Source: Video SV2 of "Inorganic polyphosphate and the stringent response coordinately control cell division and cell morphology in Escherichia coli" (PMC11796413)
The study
The authors use E. coli MG1655 mutants unable to make inorganic polyphosphate (ppk deleted), the stringent-response alarmone (p)ppGpp (relA and spoT disrupted), or both, and examine their growth, division and shape. The strain here lacks ppk and relA; spoT, which can also make (p)ppGpp, is intact.

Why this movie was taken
It shows live ppk relA cells (strain MJG2403) on a MOPS minimal medium agarose pad at 37°C, for comparison with wild type on MOPS and with mutants on rich LB pads. Grey is the transmitted-light (DIC) image. Green is FtsZ-GFP, induced with 1 mM IPTG, which reports where the division protein FtsZ is and where it forms Z-rings. Single merged panel, confocal time-lapse. The printed clock runs from 00:00 to 03:00, read as hours:minutes; with 37 frames this is about 5 min per frame (calculated). Scale bar 5 µm. Whether amino acids were added to the pad is not stated.

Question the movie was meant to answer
How do ppk relA cells grow and divide on minimal medium, how long are they, and where does FtsZ-GFP localise?

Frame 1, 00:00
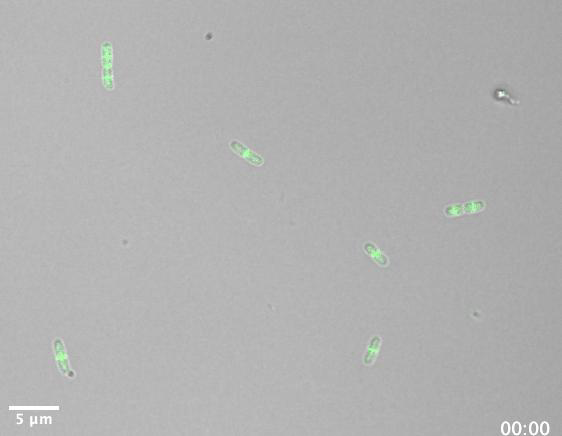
These are E. coli rods, which grow by elongating their side wall and divide when FtsZ, a tubulin-like GTPase, polymerises beneath the membrane at midcell. That Z-ring recruits the enzymes that build the septum, while the Min system and nucleoid occlusion, known from other work, keep FtsZ away from the poles and off the chromosome. This strain cannot make polyphosphate through Ppk or (p)ppGpp through RelA, the synthetase that senses amino-acid starvation; SpoT can still supply some (p)ppGpp. Unless amino acids were added, minimal medium makes cells build their own, and in other work relA mutants grow on minimal glucose like wild type whereas relA spoT mutants do not [PMC4154780]. The movie therefore tests whether growth and division stay coupled without Ppk and RelA.

At the start the cells look like ordinary short rods, about 3–5 µm long, with no filaments. Four have FtsZ-GFP concentrated at midcell, so they can already place a division site, with a dimmer pool elsewhere in the cytoplasm. One pair has a clear gap between its halves and signal near the middle of each, suggesting division is finishing or done and FtsZ has been redeployed to the next sites. The longest cell carries several patches along its length, perhaps more than one assembly site or FtsZ between nucleoids. Induced FtsZ-GFP adds to native FtsZ and could itself influence division. A single frame cannot show whether any cell is growing.

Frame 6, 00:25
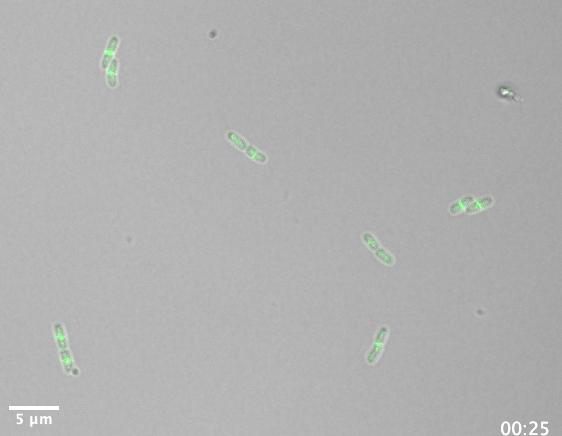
The cells are growing and completing divisions, so losing Ppk and RelA has not uncoupled the two here. The two shortest rods, the central and lower-right ones, lengthen by about a third, from roughly 3 to 4 µm, implying a doubling time near an hour if that rate holds.

In three cells the midcell FtsZ-GFP band fades as a septum appears: the upper-centre rod loses it first, around 00:10–00:15, and the central rod and the rod at lower left by about 00:20. This fits Z-ring disassembly late in constriction, returning FtsZ to the daughters; in other work FtsZ also starts to leave the septum while the late division protein FtsN is still accumulating there [PMC9426451]. The lower-left cell already concentrates FtsZ near the middle of each half. The lower-right rod keeps its ring while elongating, so it is at an earlier stage.

The longest "cell" at 00:00 was evidently a pair finishing division: its halves now slide past each other, the upper with a strong midcell band. The right-hand pair also slips side by side, each sister carrying its own ring.

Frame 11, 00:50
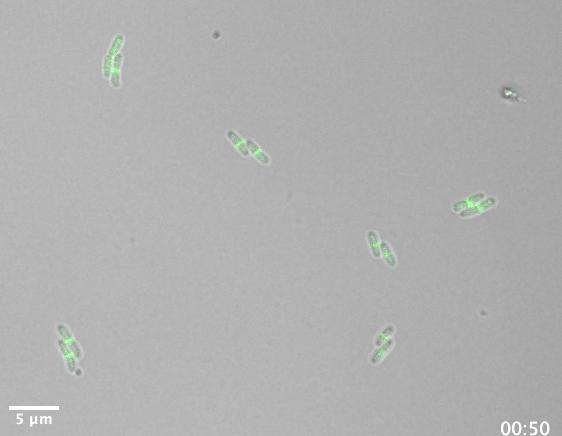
Daughter cells are separating and quickly rebuilding their division machinery, so the cycle of growth, ring assembly and septation is repeating without Ppk or RelA. The lower-right rod loses its midcell FtsZ-GFP band around 00:30, and its halves kink apart by 00:35. A new band is evident in its lower daughter by about 00:45, suggesting that FtsZ released from the old ring is reused, perhaps alongside newly made protein.

The upper-centre and central daughters and the lower-left sisters now carry FtsZ near midcell. The upper-centre daughters lengthen from roughly 2.3 to 3.0 µm, consistent with a doubling time of a little over an hour. Once septa split, sister cells pivot and slide alongside each other, probably because continued elongation pushes them together between pad and glass.

In the upper-left pair, the longer sister loses its strong band between 00:40 and 00:50 at about 4.5 µm, probably late in constriction; its partner keeps its ring. Sister cycles are therefore not tightly synchronous, but no filaments form.

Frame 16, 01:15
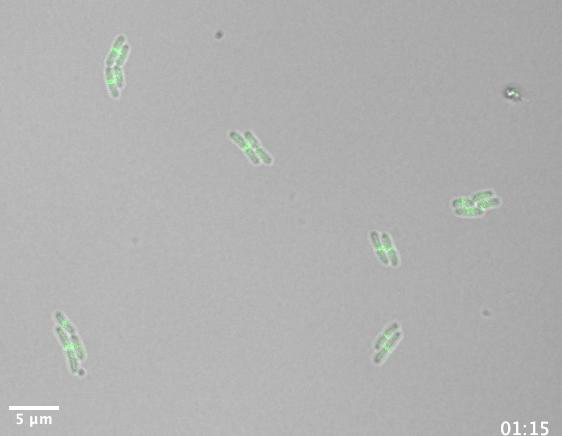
The population is entering another round of division, still with division tied to cell length: five of the twelve cells lose their midcell FtsZ-GFP band and split, giving about 17 cells, and a sixth is finishing. In the upper-left pair, the long sister splits as predicted. Its shorter partner keeps its ring until 01:00, loses it by 01:05, then divides, and new bands are already evident in two of the four daughters by 01:15. In the right-hand pair, both sisters lose their rings together around 01:05 and become four short rods with mostly diffuse FtsZ, so sister synchrony varies between pairs. One lower-left sister also divides, while the other, about 5 µm long, still carries a strong midcell ring.

One upper-centre sister has lost its band by 01:15 and shows a septal gap, while its partner still holds a bright ring. The central and lower-right pairs keep midcell rings while elongating. The central sisters grow from roughly 2.6 to 3.4 µm, consistent with a steady doubling time of about an hour. That steadiness suggests no severe starvation, though any contribution from SpoT-made (p)ppGpp cannot be seen here. Several sisters have slid nearly side by side.

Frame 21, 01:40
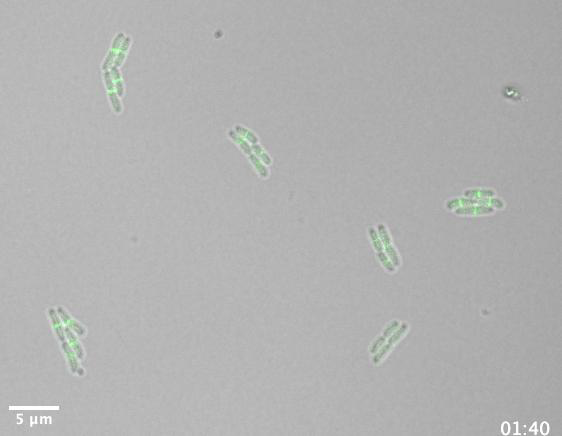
The cells that divided early in the movie are completing their next round, so interdivision time roughly matches the hour or so they take to double in length. That match keeps size stable without Ppk or RelA. The second lower-left sister loses its strong midcell ring by about 01:25 and splits. In the upper-centre pair, one sister has separated by 01:20 and the other loses its ring by 01:25–01:30, giving four short rods. In the central and lower-right pairs one sister has clearly split; its partner is probably still finishing its septum. The lower-right pair's FtsZ-GFP is now largely diffuse, consistent with subunits released from rings. These rounds come about 60–75 min after the previous ones, and the count reaches roughly 22–24.

The upper-left and right-hand daughters, born before 01:15, are instead rebuilding: most now have midcell bands, and some grow from about 3 to 4 µm. FtsZ assembly therefore leads septation by much of the cycle. Continued elongation probably drives the right-hand cells into three parallel rows. No filaments appear.

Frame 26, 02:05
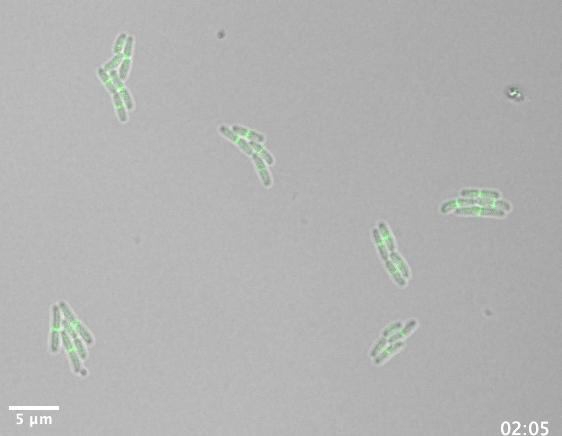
Most cells are now between divisions, elongating and rebuilding Z-rings, while a few finish septation. In the upper-left group, two cells about 4.3–4.5 µm long lose their strong midcell FtsZ-GFP band by about 01:55 and kink into separate daughters by 02:00–02:05, about an hour after the divisions that produced them. Their neighbours still hold midcell bands. In the central and lower-right pairs, the partners left unresolved at 01:40 have also split, confirming that they were only slightly behind their sisters. The count is now about 26.

The upper-centre daughters, with mostly diffuse or patchy FtsZ at 01:40, regain midcell bands, three of them by 01:50–01:55 and the fourth by 02:05, while lengthening by roughly a third. Ring assembly therefore begins well before constriction in these cells. The lower-left and right-hand cells keep their rings and reach 4–5 µm, so they are probably nearing division. Growth and ring placement remain regular, with no filaments.

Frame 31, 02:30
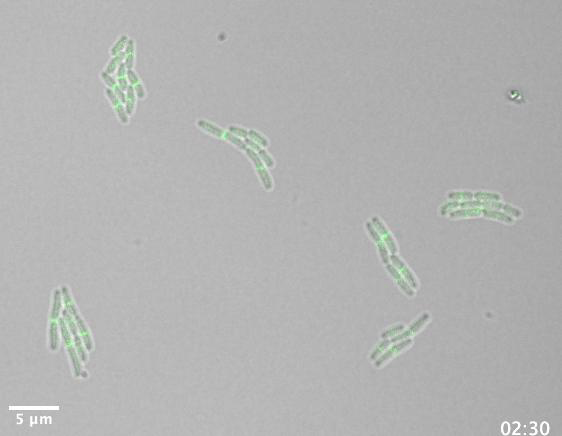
The right-hand family completes the round predicted at 02:05. Its upper cell splits around 02:10–02:15 and the others by 02:30, so four cells become about eight. FtsZ-GFP is now mostly diffuse in this family, as expected if finished rings have released their subunits. In the upper-centre family, the two shorter cells, daughters of the sister that divided first, lose their bands by 02:25–02:30 and split about 70 min after birth, while the two longer ones (about 5 µm), born roughly 10–15 min later, still hold midcell rings. The order of births is thus kept in the order of divisions.

The lower-left cells divide later and longer: two reach about 6 µm with one strong central ring. The ring is therefore placed correctly but constricts later, so division length varies between families. One neighbour shows separate bands in its two halves, so it has probably divided. Central cells gain roughly 30% in length, keeping the earlier growth rate.

In the upper-left family, the last two undivided cells lose their rings and split between 02:10 and 02:15, and cells slip abruptly alongside one another in the same step, probably as growth buckles the end-to-end chain. The total is roughly 35 cells, still without long filaments.

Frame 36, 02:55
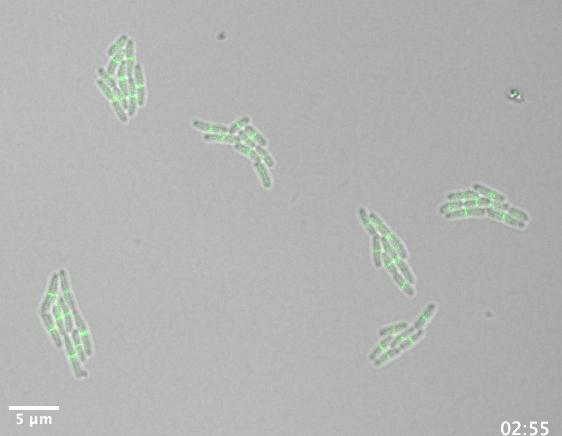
The late families now finish constriction, and their daughters rebuild Z-rings within about 10–20 minutes, so division follows correct midcell placement even in the longer cells. In the lower-left family, the two roughly 6 µm cells lose their strong central FtsZ-GFP bands by about 02:40 and split, some 70–75 min after birth. Fresh bands appear near midcell in most of their daughters by 02:50, so those cells were not blocked. The longest upper-centre cells also lose their rings by about 02:35–02:40. One daughter then slides back alongside its sister, probably as elongation shifts cells once the septum separates.

The central family divides asynchronously: one upper cell separates and kinks by about 02:40 and a daughter carries a new ring by 02:55, the lower cells split at around the same time, and the other upper cell keeps a bright midcell signal until about 02:55. In the lower-right family, the two longest cells lose their bands by about 02:40–02:45 and separate by 02:45–02:55, with new bands in the daughters. The right-hand family moves from mostly diffuse FtsZ to clear bands. The upper-left cells mainly elongate, most with midcell rings.

The count is now roughly 45, close to fourfold in two hours. This supports the hour-long doubling time, without filaments.

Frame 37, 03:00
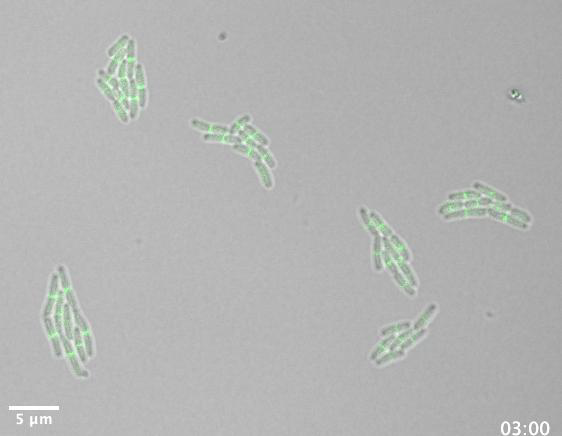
The cells keep elongating, and in five minutes the changes are a few finished septa and rearrangements between sisters. In the lower-right family, two cells lying end to end slip out of line, so their septum has separated. In the central family, the upper cell that held its ring longest now shows two separate halves, and in the upper-left family one inner cell loses its strong band and a septal gap appears in its place. In the lower-left family, the outer sisters extend and straighten while the inner ones slide past each other, probably because growth in a packed group builds up force that is released in jumps. One inner cell's bright FtsZ-GFP patch spreads along its length, perhaps an unsettled assembly rather than a mature ring. Most other midcell rings persist, including several in the upper-left family, which should divide next.

Over three hours, about eight cells become 45–50, a doubling time of roughly 70 minutes, with lengths from about 2 µm at birth to 4–6 µm at division and no filaments. Growth and division thus stay coupled here without Ppk or RelA. SpoT-made (p)ppGpp is probably sufficient: on minimal glucose, relA mutants grow like wild type but relA spoT mutants do not [PMC4154780]. This movie alone cannot test that.

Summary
E. coli rods elongate and divide where FtsZ assembles a midcell Z-ring. Here that cycle repeats without Ppk or RelA. At 00:00, about eight short cells, counting two pairs as divided or nearly so, mostly carry midcell FtsZ-GFP. By 00:10–00:35, the rings in the single rods fade as septa appear, and their daughters rebuild bands by 00:50. The right-hand and upper-left pairs divide around 00:45–01:10, the lower-left and upper-centre pairs between about 01:05 and 01:30, and the central and lower-right pairs by about 01:35–01:50. Later rounds overlap: the upper-left family divides at 01:55–02:15 and the right-hand family at 02:10–02:30, while 6 µm lower-left cells constrict only by about 02:40. Most cells divide about 55–75 min after birth. FtsZ-GFP therefore cycles between a concentrated ring and a diffuse pool, consistent with subunit release and reuse. Growing sisters slide past each other, turning chains into packed microcolonies. By 03:00 there are roughly 45–50 cells, implying a doubling time near 70 minutes. New rings are present in many of them, so the cycle is still running.

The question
The movie answers the descriptive question clearly for this field. ppk relA cells grow steadily and divide repeatedly, from about 2–3 µm at birth to 4–6 µm at division, with no filaments. FtsZ-GFP forms mainly single midcell bands, with a diffuse or patchy pool around division. The frames at 00:50 and 01:40 show rebuilt rings and short daughters; 02:30 shows the longest cells with central rings, and 03:00 shows the outcome.

The comparison needs the study's other movies. Wild type on MOPS, without the reporter, also grows into packed microcolonies of short rods, doubling in roughly an hour. The ppk relA spoT cells on MOPS show no visible growth or division in 02:40, and their FtsZ-GFP is diffuse, though only a few cells are in view. The same ppk relA strain on LB includes long filaments and a swollen cell with broad FtsZ-GFP patches. So the filaments depend on medium, and SpoT probably supplies the (p)ppGpp that growth here needs; in other work relA mutants grow on minimal glucose but relA spoT mutants do not [PMC4154780]. Only six founding groups are followed, lengths and counts are estimates, and induced FtsZ-GFP might itself help cells divide.

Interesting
1. Families differ in division length. Upper-left cells divide at about 4.3–4.5 µm around 01:50–02:15, whereas two lower-left cells, born at nearly 3 µm, reach about 6 µm before dividing around 02:40. Inherited differences in size, FtsZ amount or septal enzyme activity could explain this. The difference is fairly clear, but its cause is a guess. Lineage tracking in wild type and mutant, with chromosomally tagged FtsZ quantified at birth, would test it.

2. Rings often persist through much of the cycle before constriction, so ring assembly may not be the rate-limiting step. I am moderately confident, given 5-minute sampling. In other E. coli work, FtsN arrives about a quarter of a cycle after a persistent Z-ring forms [PMC9426451]. Imaging FtsZ together with FtsN and a septal-wall label would show whether that delay is altered here.

3. Sisters repeatedly slide side by side, sometimes within one frame. Growth forces and cell–cell adhesion could together shape the colony. The sliding is clear; the role of adhesion is speculative. Varying agarose stiffness, or deleting the adhesin antigen 43 (flu), would separate these contributions.

